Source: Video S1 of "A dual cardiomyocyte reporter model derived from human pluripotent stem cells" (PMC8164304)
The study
The authors use lentivirus to put an mCherry reporter, driven by the alpha myosin heavy chain (aMHC) promoter, into H9 human pluripotent stem cells. They derive a line from single-cell colonies, differentiate it towards cardiomyocytes with their GiWi protocol, and test how the reporter behaves. aMHC is described as mainly an atrial isoform in the human heart.

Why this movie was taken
It is part of the basic description of the reporter line during differentiation. It shows a live, unstained culture on day 11; no drug treatment is mentioned. The caption lists brightfield and mCherry videos; mCherry reports aMHC promoter activity. The first and last frames are greyscale, single-panel, transmitted-light views; whether and where an mCherry segment appears in between is not certain from them. No clock or scale bar is visible, and frame interval and scale are not given. Many of the file's frames are repeats (about 74 of 613 are distinct).

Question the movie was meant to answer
What do the differentiated cells look like and do over time on day 11, and is the reporter active in them?

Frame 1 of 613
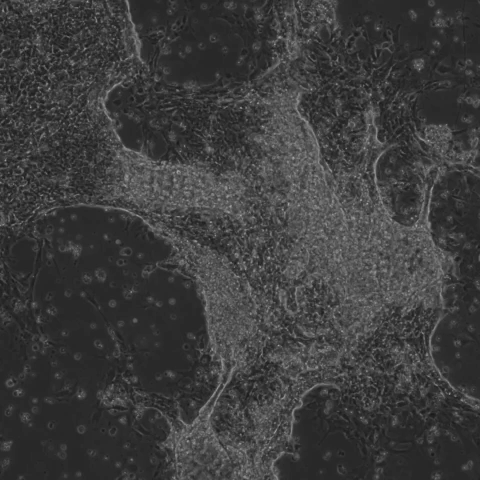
By day 11 the differentiating H9 cells have organised into a connected tissue under tension. Thick, dense ridges, where cells are packed too tightly to resolve singly, join across thinner layers of distinguishable, often elongated cells. Open areas beside them hold little but sparse spread cells and round cells, probably dead or detached. The smooth, inwardly curved margins and taut cords spanning gaps are what a cohesive sheet makes when actomyosin pulls against a few anchor points; cell loss and retraction probably opened those gaps.

In the GiWi protocol, GSK3 inhibition first activates Wnt signalling to make mesoderm, then Wnt inhibition steers it toward cardiac fate. In such cultures, cardiomyocytes commonly start beating at around this age: action potentials spread through gap junctions, calcium enters and triggers further release from the sarcoplasmic reticulum, and myosin pulls on actin in sarcomeres. The aMHC promoter drives both the motor protein's own gene and, here, mCherry.

The ridges are the likeliest cardiomyocyte regions and the thin layers may include non-myocytes, but transmitted-light contrast reflects thickness and refraction, not identity. One still frame cannot show beating, and this one carries no mCherry signal. The movie can test whether ridges shorten rhythmically and together, and whether reporter-positive cells coincide with them.

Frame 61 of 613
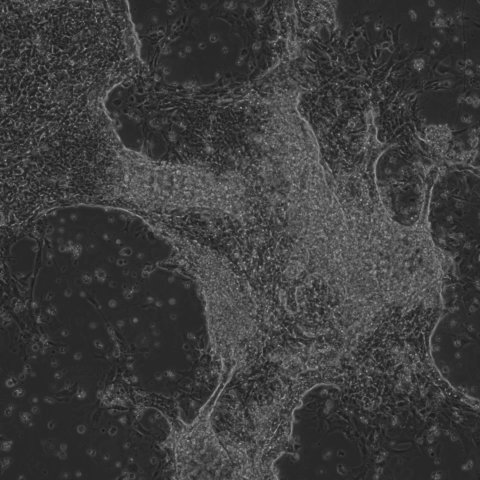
One part of the tissue starts to move at the end of this interval: the paired cords. They hold their position until about frame 53, then slide a little away from the dense mass at their lower end, toward the curved ridge beside the large gap. The mass starts to follow only faintly, and the curved ridge barely moves. That fits cells in the lower mass easing a pull they had been exerting through the cords. A new pull from the curved ridge is the alternative, but it should have shortened that ridge, and it does not.

Elsewhere the tissue holds its shape. The central ridge, the bridge to the broad cell sheet, the rounded, loosely packed patch and the gap margins stay in place, as expected when actomyosin tension is balanced by junctions and by adhesion to the dish. This does not show that those regions cannot beat: in other cultures cardiomyocytes are still between beats.

Many frames in the file are repeats and the interval is unknown, so no speed or rate can be given. The view is transmitted light, so aMHC promoter activity is not tested here.

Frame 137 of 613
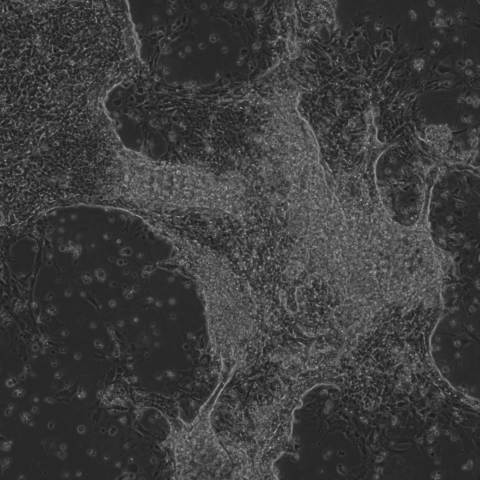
The dense mass below the paired cords relaxes. Between about frames 61 and 91 the cords slide back toward the curved ridge, while the cells of the mass, which had been drawn together, spread apart again by nearly 4% in area; by about frame 120 both are almost still. Cells that move apart within one bounded group, while the cords they were pulling recoil, fit cardiomyocytes ending a contraction: calcium is pumped back into stores and sarcomeres lengthen, and stretched neighbours restore the shape. The movie opened with this mass already shortened, so its onset was not seen.

The relaxation stays local. The curved ridge at the other end of the cords shifts only slightly, as a passive anchor would, and the central ridge and bridge do not take part. In the paper's companion mCherry video of the same field, this mass and its cords are reporter-positive while the curved ridge is nearly dark, which supports that reading.

Most round cells in the large gap hold their places, but three creep steadily in one direction without tissue moving beside them, so those few are probably loose and drifting in the medium.

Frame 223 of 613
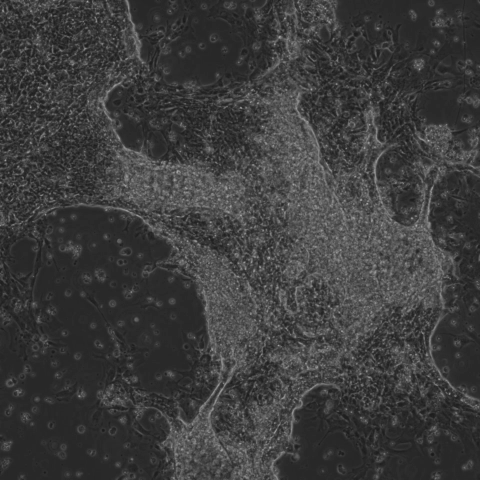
The tissue rests. After the lower mass let go, it and its cords stay where they settled, apart from a last slight creep, and no other region shortens. The ridge bordering the large gap keeps its margin, and the slender cells reaching from it into the open area are not tugged. Those cells are anchored to the ridge at one end and probably to the dish at the other, so even a modest twitch should pull on them.

A quiet stretch after a contraction is what the resting part of a beat cycle looks like: membrane potential drifts back toward threshold in pacemaking cells while calcium is held in stores. That is an interpretation, since neither voltage nor calcium is recorded here.

The isolated spread cells in the gap do not visibly crawl or change their processes. Such cells usually migrate over minutes to hours, so the recording probably covers a short real time, too short to show whether the gaps are widening or closing. The few loose round cells keep drifting slowly. No mCherry is recorded in these frames.

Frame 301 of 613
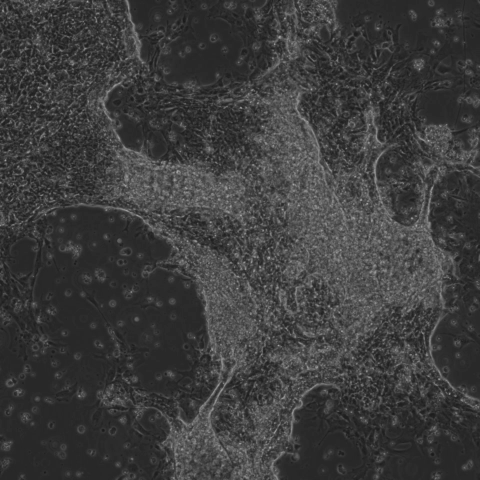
The tissue is still at rest, with no shortening and relaxation anywhere that can be separated from the slight flicker of cell texture. The lower mass does not contract again, and its cords neither slide nor slacken. The curved ridge beside the large gap, the central ridge and the bridge also hold. Sustained actomyosin tension, balanced by adhesions, keeps the sheet taut between beats.

A long pause fits a slow, immature rhythm: in young cultures the interval between spontaneous beats is set by the few cells that pace them and can be many seconds. It equally fits regions that do not beat at all, and one interval of rest cannot tell these apart. Contraction is also only the last step of excitation-contraction coupling. Cells could carry calcium transients, or have switched on the aMHC promoter, before their sarcomeres are aligned enough to move a thick, anchored tissue, so stillness does not count against cardiac identity.

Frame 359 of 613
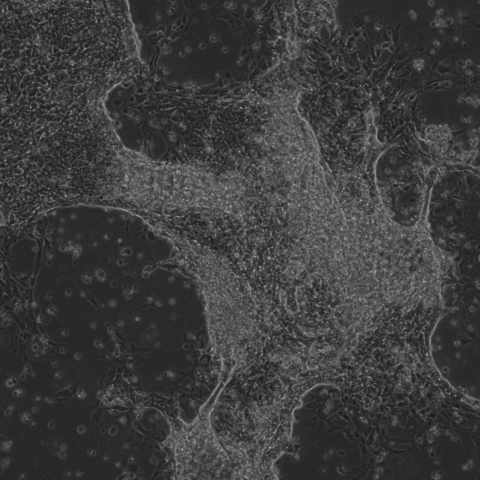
A beat begins. At frame 351 cells in the broad ridge beside the small oval gap draw together toward a point inside the ridge, and by 359 nearly the whole of that ridge has shortened, with its cells packed about 3-4% more tightly in area. The move is directed, not flicker: cells on the inner and lower sides both shift toward the centre of the ridge, the cord beside the oval gap is pulled with them, and the gap's rim follows. Movement of this kind, starting abruptly in a resting patch, fits cardiomyocytes: an action potential opens calcium channels, stored calcium is released, and myosin shortens the sarcomeres together.

The lower part of the central ridge is dragged toward the oval-gap ridge at 359, and shortening is only starting there, so the oval-gap ridge leads. It is the likeliest place for the pacemaking cells, though the wave could have entered from a neighbouring region that moves too little to see. In the companion mCherry video of this field, it is one of the brightest reporter-positive patches.

The lower mass and its paired cords, which relaxed earlier, do not join in.

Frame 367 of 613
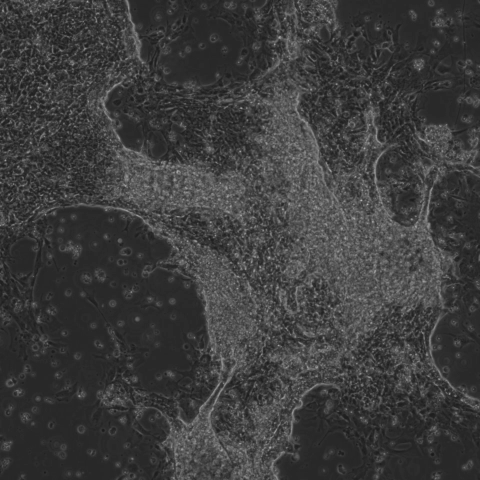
The contraction spreads from the oval-gap ridge up into the central ridge. A moment earlier the lower part of the upper ridge was being dragged toward the oval-gap ridge; now cells from both sides and from its top draw in toward the middle of the upper ridge itself, packing more than 4% more tightly in area. That change from being pulled toward a neighbour to pulling inward shows that these cells have started to shorten actively. The oval-gap ridge meanwhile holds its shortened state.

Activation arriving at one dense patch after another fits an action potential passing from cell to cell. In sheets of stem-cell-derived cardiomyocytes, a small group of pacemaking cells starts the wave, and gap junctions carry it outward (PMC5339708). Stretch from the first ridge could also help trigger the second, which these images cannot separate.

The rim of the oval gap and the rounded, loosely packed patch below shift further, following the contracting tissue. The bridge to the broad cell sheet has barely begun to move, and the sheet beyond it is still.

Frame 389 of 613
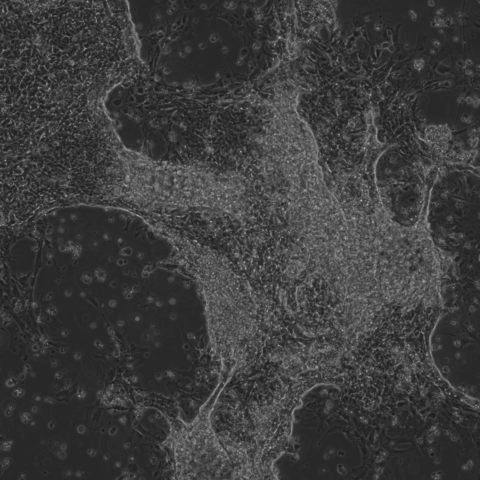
The contraction reaches the bridge between the broad cell sheet and the central ridge. At frame 375 the end of the bridge nearest the central ridge starts to move, and by 389 cells from both ends draw in toward its middle, packing about 4% more tightly in area. The edge of the broad sheet next to the bridge is now tugged toward it, while the body of the sheet stays still. The central ridge completes its shortening over the same interval, and the oval-gap ridge stays contracted.

The movement has therefore travelled as one wave, from the oval-gap ridge through the central ridge to the bridge, over only a handful of new images. The three regions behave as an electrically connected chain, which fits gap-junction coupling along the dense tissue. Movement shifting from site to site is what a travelling wave does, so it does not argue against beating. In the companion mCherry video the bridge is strongly reporter-positive, as are the two ridges.

The speed cannot be given because the time base and scale are unknown.

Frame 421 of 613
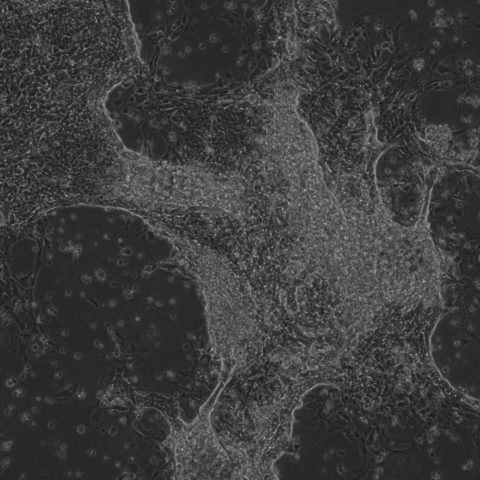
The whole chain of tissue is now contracted and stays so. The bridge finishes shortening by about frame 401, its two ends having drawn in toward its middle and its cells packed more than 5% more tightly in area. The edge of the broad sheet beside it is stretched further toward the bridge, but the rest of the sheet resists. After that the bridge, the central ridge and the oval-gap ridge hold nearly the same shape to 421.

A plateau like this fits tension held while calcium stays high in the cells. Each patch shortens toward its own centre, so the tissue between the patches and at their edges is stretched. That is why the outer margins and gap rims move much less than the cells inside: shortening in one place is taken up by lengthening next to it, close to an isometric contraction for the sheet as a whole.

The curved ridge beside the large gap is only nudged, although it is as dense as the beating tissue. Density alone therefore does not mark the contracting cells. The lower mass below the paired cords remains at rest.

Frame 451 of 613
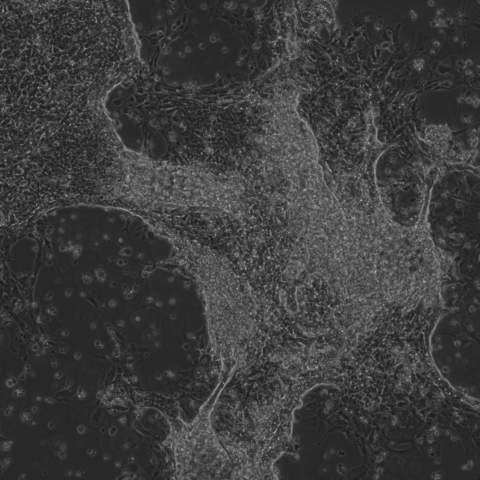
The contraction is held through most of this interval and starts to ease at its end. All three patches remain shortened, but by frame 451 tissue along the lower central ridge and the rim of the oval gap has begun to slide back, and the rounded, loosely packed patch below, which had been pulled along, has lost most of its shift. The bridge still holds its shortened shape almost unchanged.

Relaxation showing first in the part of the chain that was activated early fits the order of the wave: calcium should begin to fall soonest in the cells that were excited first. Passive recoil of stretched tissue around the ridges probably contributes, since the earliest return is along their edges.

The ridge and the bridge do not alternate. They shorten one after the other and then overlap in the contracted state, as coupled regions activated with a delay should. The lower mass and its cords again take no part.

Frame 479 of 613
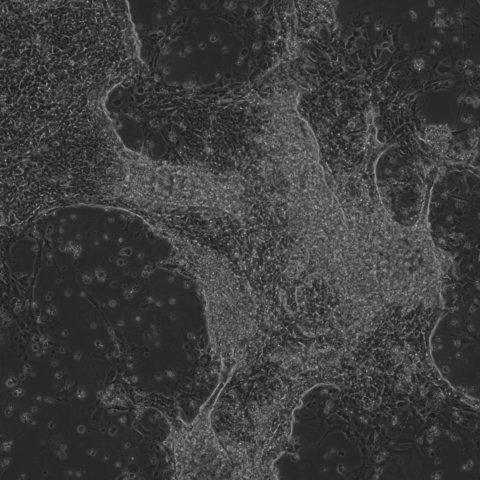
The two ridges relax. In steps at about frames 465 and 479, cells of the oval-gap ridge and of the central ridge slide back toward where they lay before the beat, recovering more than half of their shift, and the packing loosens accordingly. The cord and rim of the oval gap, which had been drawn with the ridge, return with them.

The bridge does not relax yet. Its ends stay drawn in toward its middle and the neighbouring edge of the sheet stays stretched. The region activated last is thus still contracted while the regions activated first let go, so the relaxation follows the same path as the contraction. That is what a wave of excitation leaves behind when each region stays active for a similar time, as calcium is pumped back into stores and cross-bridges detach.

Inward movement followed by return, in the same cells, is what separates a beat from compression flicker, and it is now visible in the ridges.

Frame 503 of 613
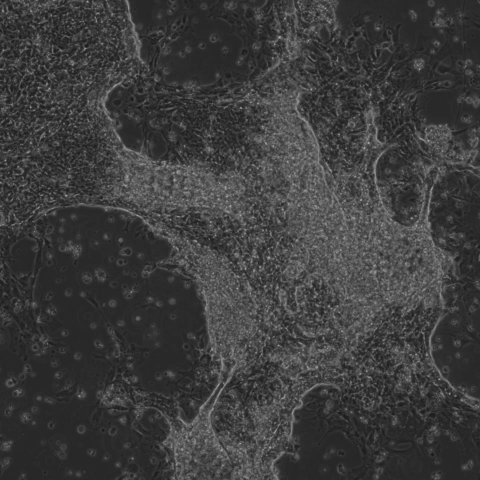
The bridge now relaxes, the last link of the chain to do so. From just after frame 479 its two ends slide back outward from its middle, and by 503 more than half of the shortening is gone; its packing loosens and the stretched edge of the broad sheet springs back with it. The changes in the bridge's dark spots and along its lower edge over this interval come with this movement, as cells that had thickened flatten again, with compression adding some flicker.

The two ridges, which relaxed first, settle further toward rest. The order of relaxation, ridges and then bridge, matches the order in which they contracted, which supports one propagated excitation rather than three independent twitches. The relaxation is drawn out over more new images than the onset was. Slow calcium removal is a likely reason, because these young cells have immature calcium stores, but calcium is not recorded.

The lower mass and its cords remain at rest, so this beat is confined to the connected upper chain.

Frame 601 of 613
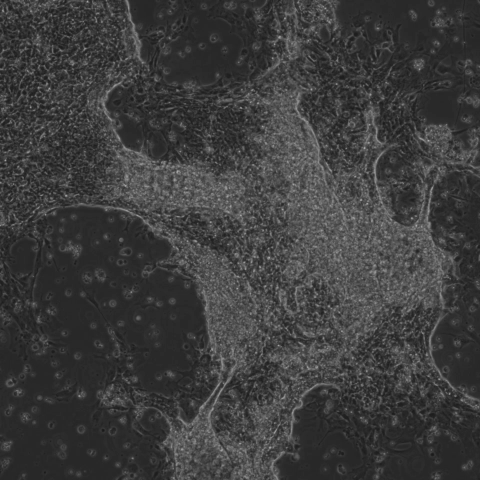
The tissue returns to rest and stays there. The bridge, the last region to let go, loses its remaining shortening over the first part of this interval, and by the end all three patches lie within a tenth of their peak shift of where they started. Their cells have gone inward and come back, with the margins and cords restored, so the change was elastic and left no lasting rearrangement. No second wave begins.

Across the frames, this day-11 culture shows one complete beat of the connected upper chain, running from the oval-gap ridge through the central ridge to the bridge, and the end of an earlier contraction in the lower mass. The two contracted at different times, so they are probably not coupled tightly enough to beat together, although a long conduction delay between them cannot be excluded. With one cycle seen and no time base, there is no beat rate.

No mCherry is shown in this file, so reporter activity has to be read from the companion mCherry video of the same field, where the regions that contracted are the reporter-positive ones.

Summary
The day-11 cells form one cohesive tissue in which separate patches beat. Thick ridges and a dense bridge join thinner layers around nearly cell-free gaps, under steady tension.

At the start the dense mass below the paired cords is already shortened; it lets go between about frames 53 and 120 and its cords recoil. After a long rest, one wave of contraction crosses the upper tissue. It begins in the ridge beside the oval gap (351-359), spreads through the central ridge (359-375) and reaches the bridge (375-401). Cells draw toward the centre of each patch, packing about 4-7% more tightly in area, while margins move less because neighbouring tissue stretches. The ridges relax first (about 451-480) and the bridge last (about 480-540), and the cells return to within a tenth of their peak shift. The order fits an action potential passed through gap junctions, but voltage and calcium are not recorded. The thin layers and the curved ridge beside the large gap are only pulled along. Most round cells in the gap stay put; three drift slowly. Real time and scale are unknown.

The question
Answered for what the cells look like and do. They form ridges, a bridge, thinner layers and cords, and they contract: one complete beat of the upper chain is visible (351 to about 540), plus the end of an earlier contraction in the lower mass (to about 120). One cycle without a time base gives no beat rate.

Reporter activity is not answered by this file, because it holds only transmitted-light frames. The companion mCherry video (Video S2) shows the same field and answers it: the oval-gap ridge, a strip of the central ridge, the bridge, and the lower mass with its cords are reporter-positive. These are the regions that contract here. The curved ridge, the rounded patch and the thin layers are nearly dark. Video S2 also shows a wave in the same order, from oval-gap ridge to central ridge to bridge.

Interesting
1. The lower mass and the upper chain contract at different times, although both are reporter-positive and joined by continuous tissue. The reporter-poor curved ridge and rounded patch lie between them, so non-myocytes may insulate or delay conduction; in other work, fibroblasts between two cardiomyocyte networks slowed signal propagation (PMC3123623). Confidence is high for the timing, low for the cause. Map voltage or calcium over many beats, then pace one patch and see whether the other follows.

2. The curved ridge is as dense as the beating tissue, yet it neither shortens nor carries much mCherry. Density alone is therefore a poor marker of cardiomyocytes. Its passivity is clear; its identity is a guess. Stain for cardiac troponin T and vimentin in the imaged field.

3. In Video S2 mCherry brightness rises by about 1-6% in the upper patches as they contract and falls back as they relax. The likeliest cause is cells packing together or shifting in focus, since transcription and mCherry turnover are far too slow to follow a beat. The rise is measured; the cause is inferred. Abolish shortening with blebbistatin: the brightness change should vanish while calcium transients continue. This matters for any dim voltage or calcium signal read from beating tissue.

